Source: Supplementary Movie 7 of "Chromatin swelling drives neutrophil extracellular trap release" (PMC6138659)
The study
The authors film neutrophils freshly isolated from the blood of healthy human donors after stimuli that make them release their DNA as NETs. They use live fluorescence microscopy and atomic force microscopy to study the physical side of this process in single cells.

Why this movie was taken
Most of the paper uses one chemical stimulus, PMA; this movie sets it beside two others. Three panels, labelled in red: left, PMA (phorbol-myristate acetate, 100 nM); middle, LPS (lipopolysaccharide from Pseudomonas aeruginosa, 25 µg/ml); right, CaI (calcium ionophore, 4 µM). The grey-white signal is Hoechst 33342, which stains chromatin; cell membranes are not stained. Live wide-field fluorescence, one image per minute. The printed clock runs from 00:05:00 h to 03:34:00 h, probably counted from addition of the stimulus (not stated for this file). Scale bar 30 µm in each panel.

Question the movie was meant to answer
How do the shape, area and brightness of the stained chromatin behave over time under each stimulus, and how do the three stimuli compare?

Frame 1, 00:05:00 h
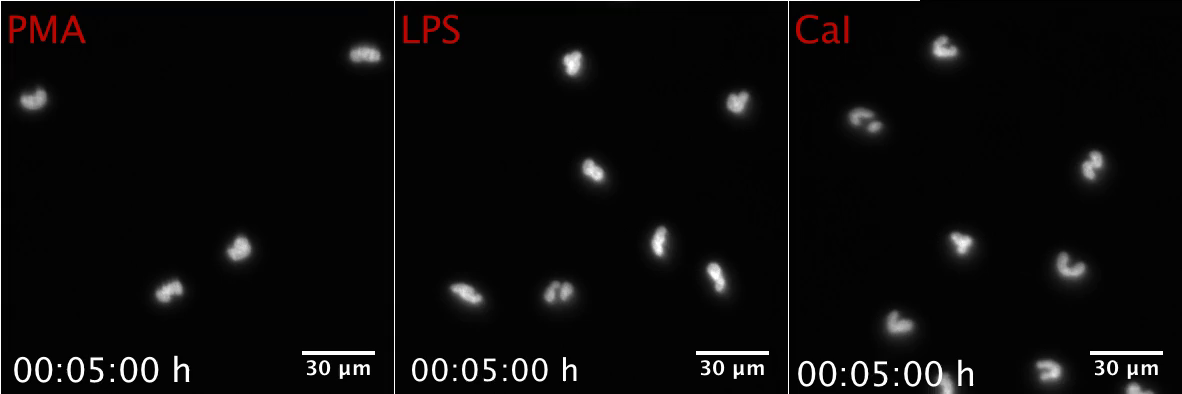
These are human neutrophils, short-lived blood cells that crawl, engulf microbes and release toxic granule contents. Each packs its DNA into a few linked lobes of dense heterochromatin inside a nuclear envelope, a shape thought to help the cell squeeze through tissue. As a last resort, a neutrophil can decondense that chromatin, break its envelope and plasma membrane, and expel the DNA as a NET.

The three stimuli enter this programme by different doors. From other work, PMA activates protein kinase C directly and drives the NADPH oxidase. LPS is a bacterial surface signal usually read by TLR4, although NET release to Pseudomonas LPS was TLR4-independent in one study [PMC5095130]. The ionophore lets calcium flood in, which switches on PAD4 to citrullinate histones; whether that is needed is disputed, since PAD inhibitors did not stop ionophore NETs [PMC5496738]. Granule proteases such as elastase can also cut histones. The movie asks whether these routes converge on the same chromatin swelling, and how fast.

At five minutes, the chromatin in all three groups is still packed as in resting cells: Hoechst marks bright, sharply bounded nuclei roughly 10–15 µm long, with bilobed, trilobed or horseshoe outlines, and no DNA spreads beyond them. Whatever signalling has begun has not visibly loosened the chromatin. Nuclear shape already varies between cells, so each cell is best compared with its own start; cytoplasm and membranes are unstained, so activation there would go unseen.

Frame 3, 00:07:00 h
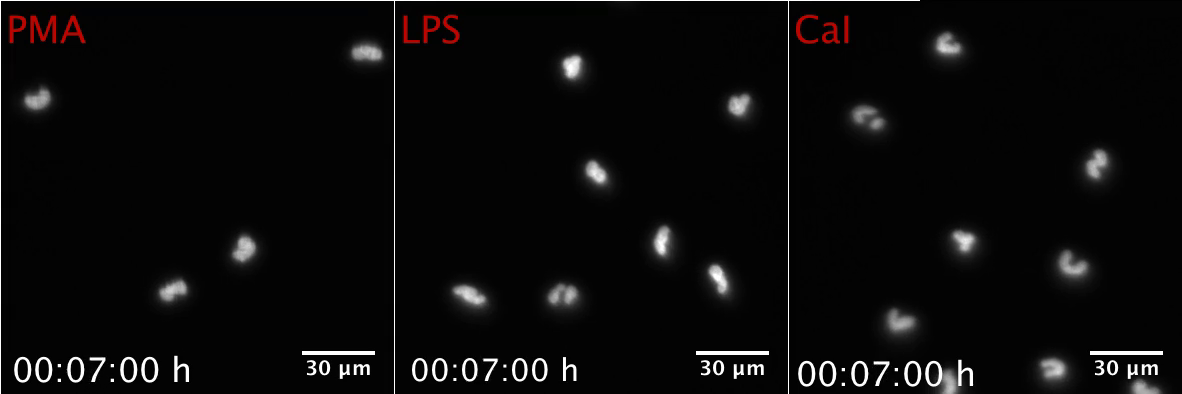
The chromatin is still holding its resting architecture under all three stimuli. Each nucleus keeps its own lobes, indentations and sharp Hoechst edge, with no lasting gain in area or loss of brightness. In other work the ionophore raises cytosolic calcium within seconds to minutes, so if that has happened here, the signal has not yet become visible loosening of the chromatin. Histone modification or cleavage probably has to build up before the packing gives way, though these steps could already be under way below what Hoechst can show.

The cells are not crawling appreciably either: nuclei within each group keep nearly the same spacing, and their small common shift is stage drift. A migrating neutrophil can cover roughly 10 µm per minute and reshapes its lobes as it goes, so these cells are probably settled on the glass, and later shape changes can be compared with a steady baseline.

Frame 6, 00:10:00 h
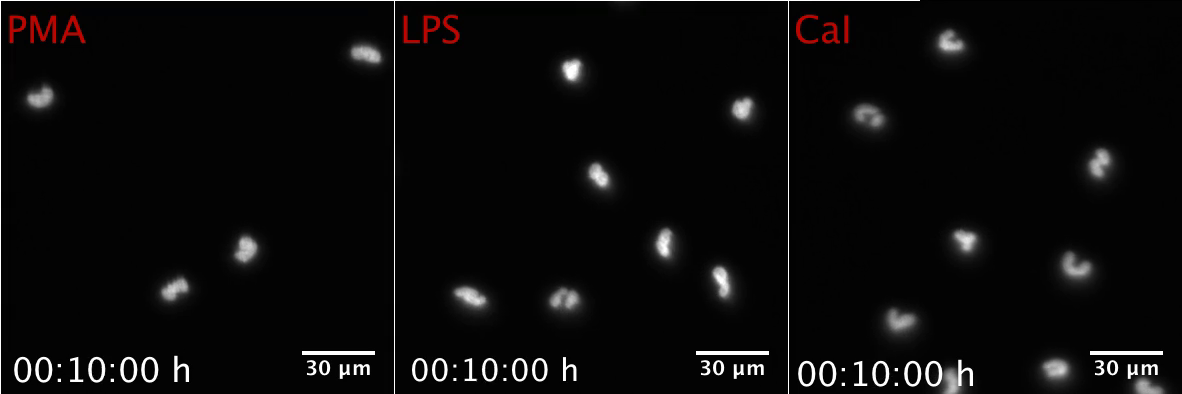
The chromatin stays condensed under all three stimuli, and ten minutes on the clock is still too early for any route to have produced visible swelling. Each nucleus keeps its lobes, clefts and sharp Hoechst boundary, with no sustained gain in area or dimming.

What does move slightly is the arrangement of lobes in a few cells. In one ionophore-treated neutrophil, the small lobe that looked detached now sits closer to the curved remainder, and a couple of LPS-treated nuclei have slightly altered outlines. The lobes of a neutrophil nucleus are joined by thin, flexible chromatin bridges, so the cytoskeleton can probably shift or turn them without loosening the DNA; a small change in focus could look similar. These adjustments are therefore weak evidence for a NET response. Early signalling, such as oxidant production or histone modification, may be progressing, but Hoechst does not report it.

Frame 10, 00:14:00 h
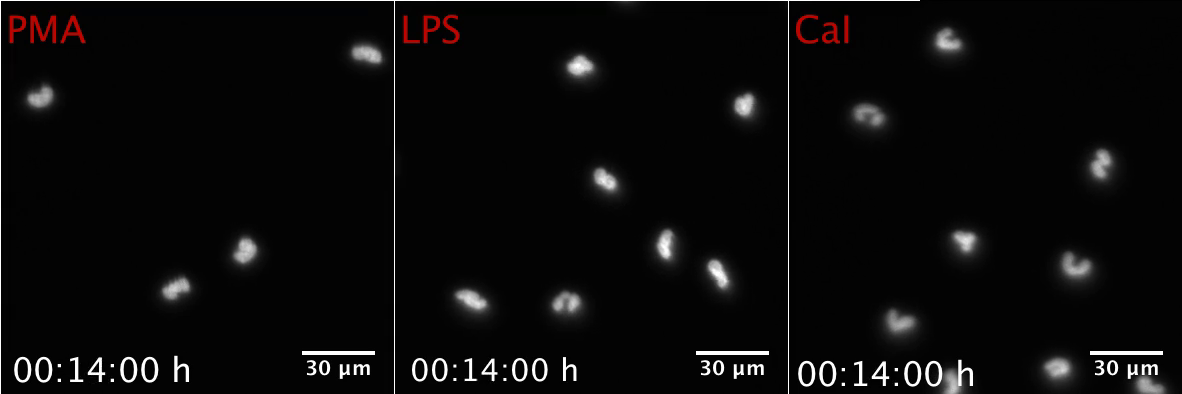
Some LPS-treated neutrophils are now moving and turning their nuclei, while the chromatin remains condensed under all three stimuli. In the uppermost LPS cell, the compact upright nucleus swings into a sideways, broader outline, mostly in the last two minutes, and shifts about 3 µm. Two neighbours, the bilobed cell below it and the elongated one near the lower edge, move by similar amounts in different directions, so stage drift alone cannot explain it. The nuclei keep sharp Hoechst edges and show no clear swelling or dimming, so this is repositioning of packed lobes rather than decondensation.

The likely driver is a still-working actomyosin cytoskeleton pulling on the nucleus as the cell spreads or creeps, although neither cytoskeleton nor membrane is stained. PMA and ionophore nuclei stay almost fixed. My earlier description of the cells as settled therefore needs qualifying for LPS, though with so few cells, weaker adhesion or differences between cells could also explain the contrast.

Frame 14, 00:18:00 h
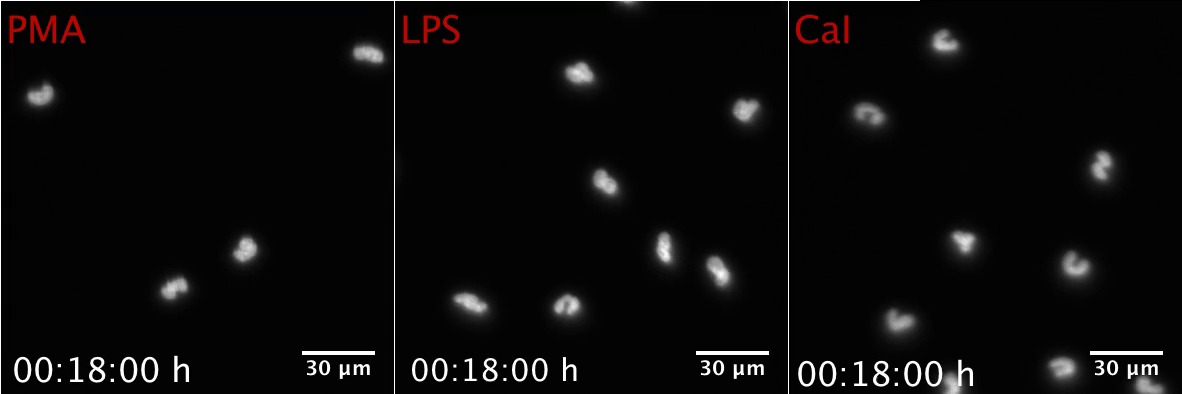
Chromatin decondensation is starting in some LPS-treated neutrophils, while chromatin under PMA and the ionophore keeps its resting form. Four LPS nuclei (the uppermost, the upper-right, the bilobed and the elongated lower-right one) each gain nearly a fifth in projected area over these four minutes, by small steps every minute, and their mean Hoechst signal falls by about a tenth. The upper-right nucleus also opens early into a heart-shaped outline that still shows its lobes.

Wider and dimmer is what chromatin looks like as its packing loosens and the same DNA spreads through more space. A nucleus flattening as its cell spreads on the glass would also look wider and thinner, and some of the shape change may be that. But the gain is steady rather than a single shape change, runs in parallel in four cells, and is almost absent in the narrow nucleus nearby, so a focus shift is unlikely and early swelling is the better reading. The horseshoe nucleus does the opposite and tightens and brightens a little.

Lobes, clefts and sharp Hoechst edges persist, so the loosening is still slight. The uppermost and lower-right nuclei also keep shifting by about 2 µm, so their cells can probably still move while their chromatin begins to give way.

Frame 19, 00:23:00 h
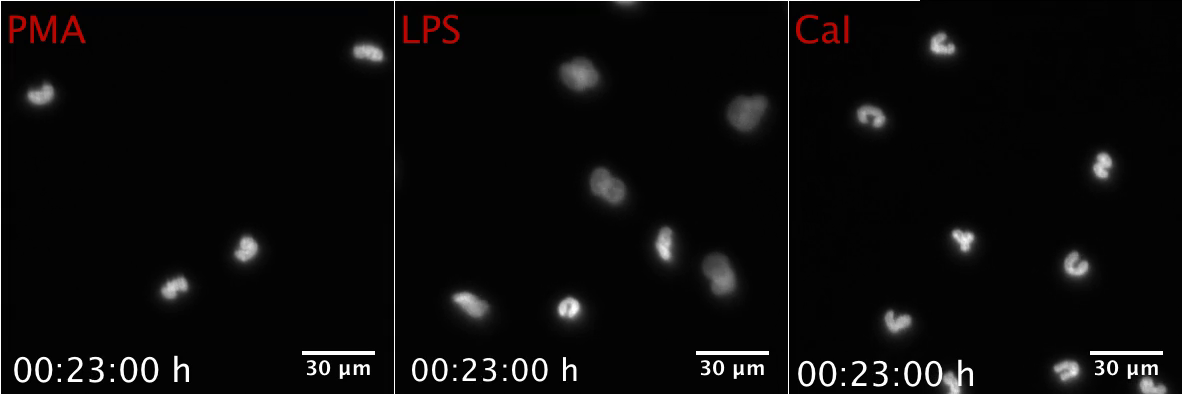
Decondensation is now unmistakable in four LPS-treated neutrophils, and it is not synchronous across the group. The nucleus near the upper right grows from about 10 to 17 µm across, and the uppermost, the bilobed one and the elongated one at the lower right also roughly double or more in area as their Hoechst signal dims and clefts soften. The same DNA is probably spreading through a larger volume as its histone packing loosens, and the fastest gain comes between about 00:19 and 00:22.

In the lower-right cell, the upper lobe pales before the other, so decondensation can start locally. The swelling bodies keep rounded, bounded outlines, so something still contains the chromatin: perhaps the nuclear envelope or lamina, perhaps already only the surrounding cytoplasm and plasma membrane. None of these is stained, and no DNA is seen leaving a cell.

Two LPS neighbours remain bright and compact, the horseshoe nucleus becoming tighter and brighter and the narrow one gaining only a little area, while the lower-left one begins to broaden and pale. PMA and ionophore chromatin stays packed; the ionophore nuclei's late sharpening is probably refocusing.

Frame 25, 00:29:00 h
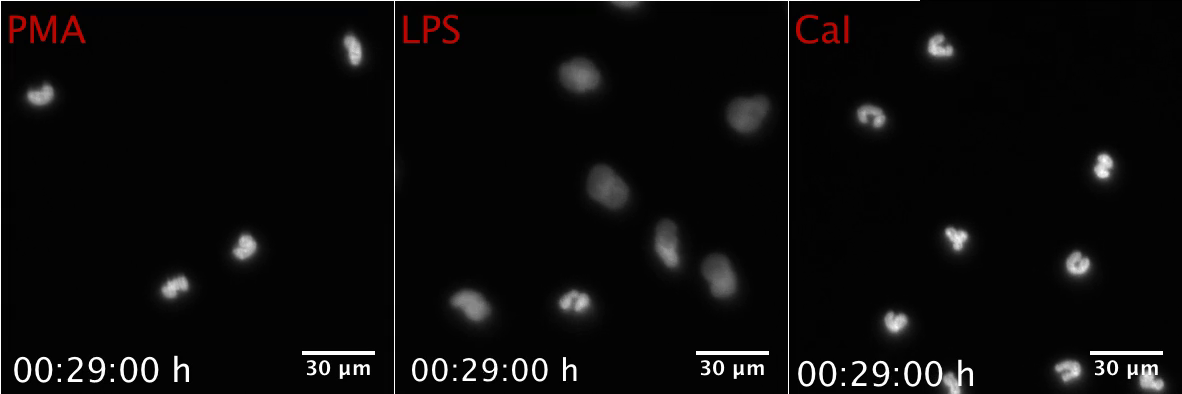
Decondensation is recruiting more LPS-treated neutrophils, and most early responders are still expanding, though at different rates. The bilobed cell gains most among them: its cleft fills in, the two lobes become one smooth oval, and the area rises by about 40%, as loosened chromatin probably pushes outward and erases the nuclear folds. The uppermost and lower-right nuclei grow by roughly 15%, while the upper-right one grows by only about 6%, so swelling has nearly stopped there for now.

The narrow nucleus, still bright and compact at 00:23, lengthens from about 13 to 16 µm and pales from its upper end while the lower end stays dense, a second case of local onset. The lower-left nucleus also broadens and dims. The tight horseshoe opens into a two-lobed arch, mainly around 00:25–00:27, but remains bright, so this is mostly lobe rearrangement.

PMA and ionophore chromatin stays packed. One PMA nucleus turns by roughly 60° and shifts about 6 µm, fastest around 00:26–00:27; its cell is probably still motile, so movement is not specific to LPS.

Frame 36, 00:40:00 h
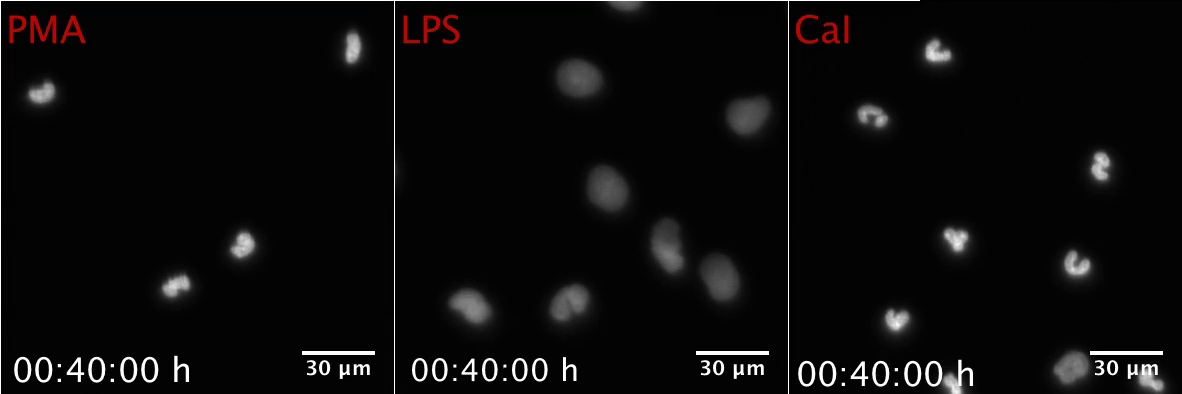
The ionophore route has now produced its first clear chromatin decondensation, in one cell, and abruptly. The neutrophil near the scale bar keeps a bright, compact curved nucleus until about 00:36, pales and fills in its cleft by 00:38, and by 00:40 is a dim, rounded body about 13 µm across with twice its former area. Its ionophore-treated neighbours stay lobed and bright, so whatever the calcium rise set in motion seems to reach a tipping point separately in each cell.

Under LPS, the last tightly packed nucleus, the horseshoe, follows: its two lobes widen and dim from about 00:35, reaching roughly 17 µm with the cleft still visible. Two earlier responders have not finished swelling. The uppermost nucleus gains about 40% in area as it smooths into an oval, and the lower-right one about 30%, nearly half of it in a single minute at 00:37, with a drop in brightness. A restraint on that chromatin probably gave way suddenly, though nothing stained shows which. The bilobed and upper-right nuclei grow little. The narrow nucleus broadens yet keeps its dense lower end, so decondensation spreads slowly there.

PMA chromatin remains condensed, and no DNA is seen leaving a cell in any group.

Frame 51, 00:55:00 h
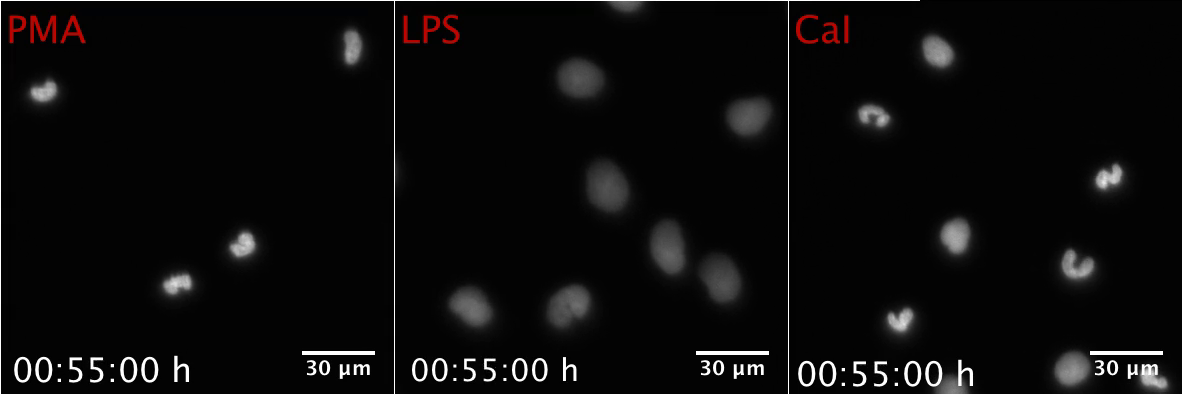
PMA now produces its first decondensation, in one cell, while the ionophore goes on recruiting cells one by one. The uppermost PMA nucleus, which turned earlier, keeps its area until 00:50; then it begins to broaden, and by 00:55 it is about 40% larger and clearly paler, its upper end first. The other three PMA nuclei stay packed.

Two more ionophore-treated neutrophils switch at almost the same time. In the central trilobed nucleus, the lobes loosen from about 00:42 and merge into a dimmer body by 00:47, growing from about 10 to 13–15 µm. The uppermost nucleus begins at 00:41, fills its cleft more slowly and becomes oval by 00:50. The curved nucleus to the right widens and pales only in the last two minutes, while the bilobed cell above it turns its nucleus but stays condensed.

Under LPS, the narrow nucleus loses its dense lower end and becomes an evenly stained oval, about 40% larger, so decondensation has now spread through it. The horseshoe nucleus grows by about a quarter with its cleft still visible, the lower-left one takes a small abrupt step at 00:48, and the bilobed one creeps upward. Only the uppermost, upper-right and lower-right nuclei now hold nearly constant area. No DNA is seen leaving a cell.

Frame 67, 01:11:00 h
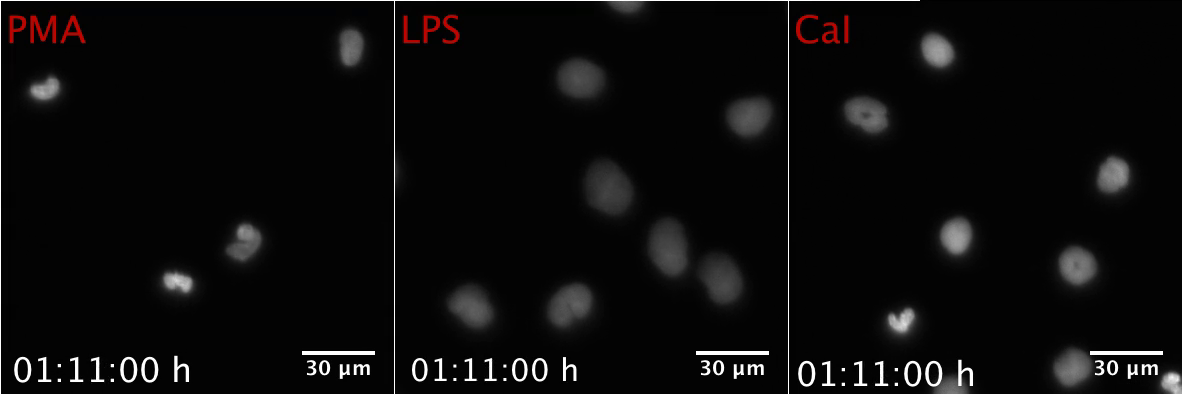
PMA decondensation spreads from its first cell to a second, and a third begins at the end. The uppermost PMA nucleus finishes widening by about 01:10, losing its waist at nearly twice its original area. In the PMA cell just right of the lower centre, the nucleus opens from about 01:02–01:04, and by 01:11 its lower part is broad and pale while one small upper lobe stays bright. This is local onset again, as under LPS, so lobes of one nucleus can loosen at different times. The upper-left nucleus starts to pale and widen at about 01:10; its lower neighbour stays packed.

Three more ionophore-treated cells switch: the curved nucleus at right by 00:58, the bilobed one by about 01:05, and the upper-left arch from about 01:05, widening from about 14 to 19 µm as it dims. In two of them the swelling arms close around a small dark centre, probably cytoplasm caught between lobes. One V-shaped nucleus remains condensed.

LPS chromatin is not fully at rest. The bilobed cell jumps by about 11% in one minute at 00:56 and ends more than 20% larger, and the narrow one grows by a fifth. A sudden step after slow growth suggests that a restraint failed, though no stained structure shows which one. Outlines remain rounded, and Hoechst alone does not show whether any membrane has opened.

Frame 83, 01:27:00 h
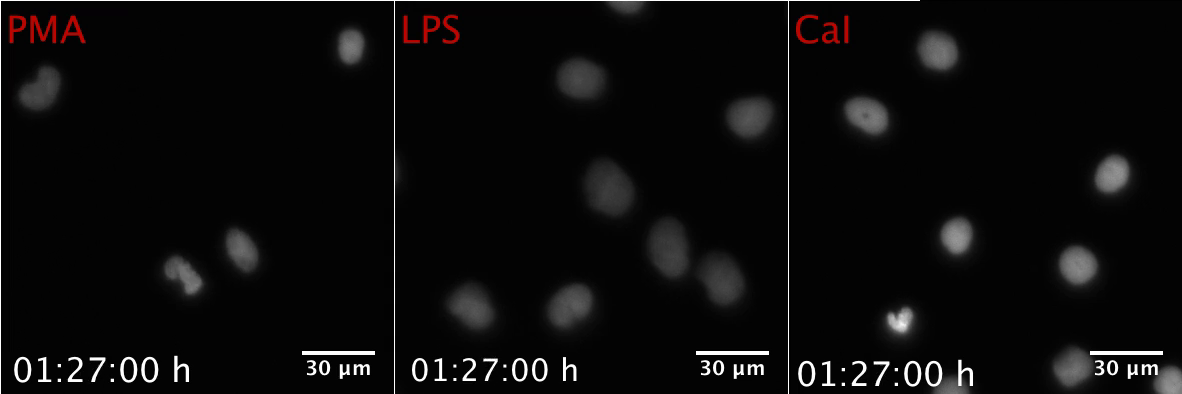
Decondensation now reaches all four PMA-treated neutrophils, and one of them shows a second behaviour: its chromatin swells and then contracts. In the cell right of lower centre, the last dense lobe merges as the nucleus grows to about 190 µm² by 01:18, nearly three times its start. It then shrinks within minutes to about 145 µm², becoming a smooth, somewhat brighter oval. Loosened chromatin is unlikely to pull itself together, so the cell body is probably rounding up around it; in the study's membrane-labelled PMA film, spread cells round up while swelling chromatin fills them, until the membrane lies close around it.

The upper-left nucleus, loosening since 01:10, widens into a pale bent body about 20 µm long and about 200 µm² in area. Its lower neighbour loosens one lobe first, from about 01:17, then lengthens and turns while keeping its lobes. The uppermost PMA nucleus holds at about 110–115 µm².

Ionophore nuclei mostly smooth and round up. The uppermost one, oval since 00:50, expands abruptly by about a fifth at 01:13 and dims, continuing from about 13 to 16 µm. A cell at the lower-right corner also pales, while the V-shaped nucleus stays condensed. LPS nuclei change little, apart from slow growth of the narrow one. No loose DNA is seen around any cell.

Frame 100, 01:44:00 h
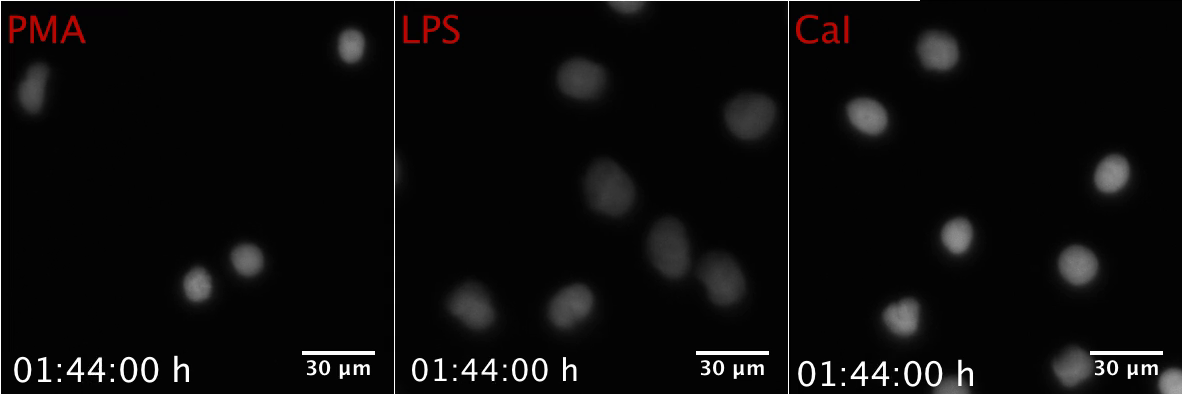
The last condensed neutrophil in the ionophore group now switches: its V-shaped nucleus starts to open at about 01:29, then pales and widens from about 11 to 14 µm, with a cleft still visible at 01:44. Decondensation has therefore reached every well-visible nucleus, but ionophore onsets span nearly an hour, so each cell's own threshold probably matters as much as the stimulus. In an earlier responder, the small dark centre also fades as chromatin closes over it.

Under PMA, the main event is contraction. The lobed nucleus near the lower centre peaks at 01:29 and folds within a few minutes into a compact, still mottled oval; its neighbour shortens from about 17 to 13 µm into a disc; the upper-left body straightens, stays elongated and loses about a fifth of its area. All three brighten as they shrink, so the chromatin is being gathered into a smaller footprint rather than lost, probably because the cell body rounds up and becomes taller. The fourth stays at about 110 µm².

Under LPS, the upper-right nucleus expands abruptly, by a fifth in the single minute to 01:30, with a drop in brightness, and ends about a third larger, while its neighbours do not move. A restraint around that chromatin probably gave way, whether envelope or plasma membrane cannot be told. Its new outline is still smooth and rounded.

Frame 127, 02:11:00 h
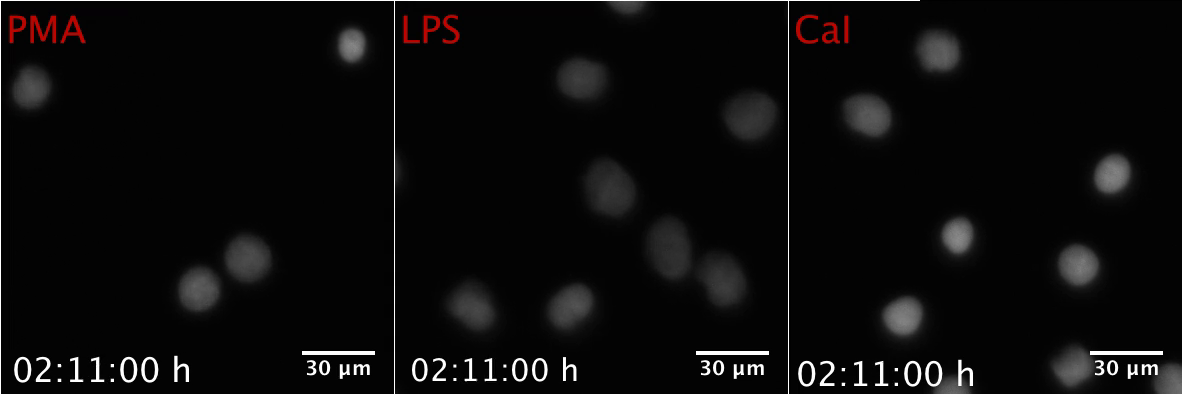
PMA-treated neutrophils enter a second, explosive expansion after contracting. In the lower pair, the right-hand chromatin has shrunk to about 115 µm², then jumps to 181 in the single minute to 01:52 and reaches about 245; its neighbour jumps from 105 to 174 µm² at 02:01. The upper-left chromatin contracts until 02:10 and starts to jump in the last minute. The fourth stays compact, so this step too is timed cell by cell.

The plasma membrane probably ruptures here and chromatin begins to escape. Just before the jump, the chromatin is a smooth disc 12–13 µm across, close to the rounded cells in the study's membrane-labelled PMA film (about 13–14 µm), where chromatin fills the cell and then leaves through a membrane gap as a diffuse cloud. At nearly 18 µm it is now larger than such a cell. From other work, NETs can spread as a compact cloud around the cell as well as in strands [PMC10418979]. Failure of an inner restraint is less likely, because in the study's fixed PMA-treated cells lamin B1 ruptures as swelling starts. No membrane is stained here, so rupture is inferred.

Under the ionophore, the former V-shaped nucleus rounds, and the upper-left oval takes a smaller step, about 13%, at 01:55 and continues to about 230 µm². LPS chromatin changes little, apart from the slowly growing narrow nucleus.

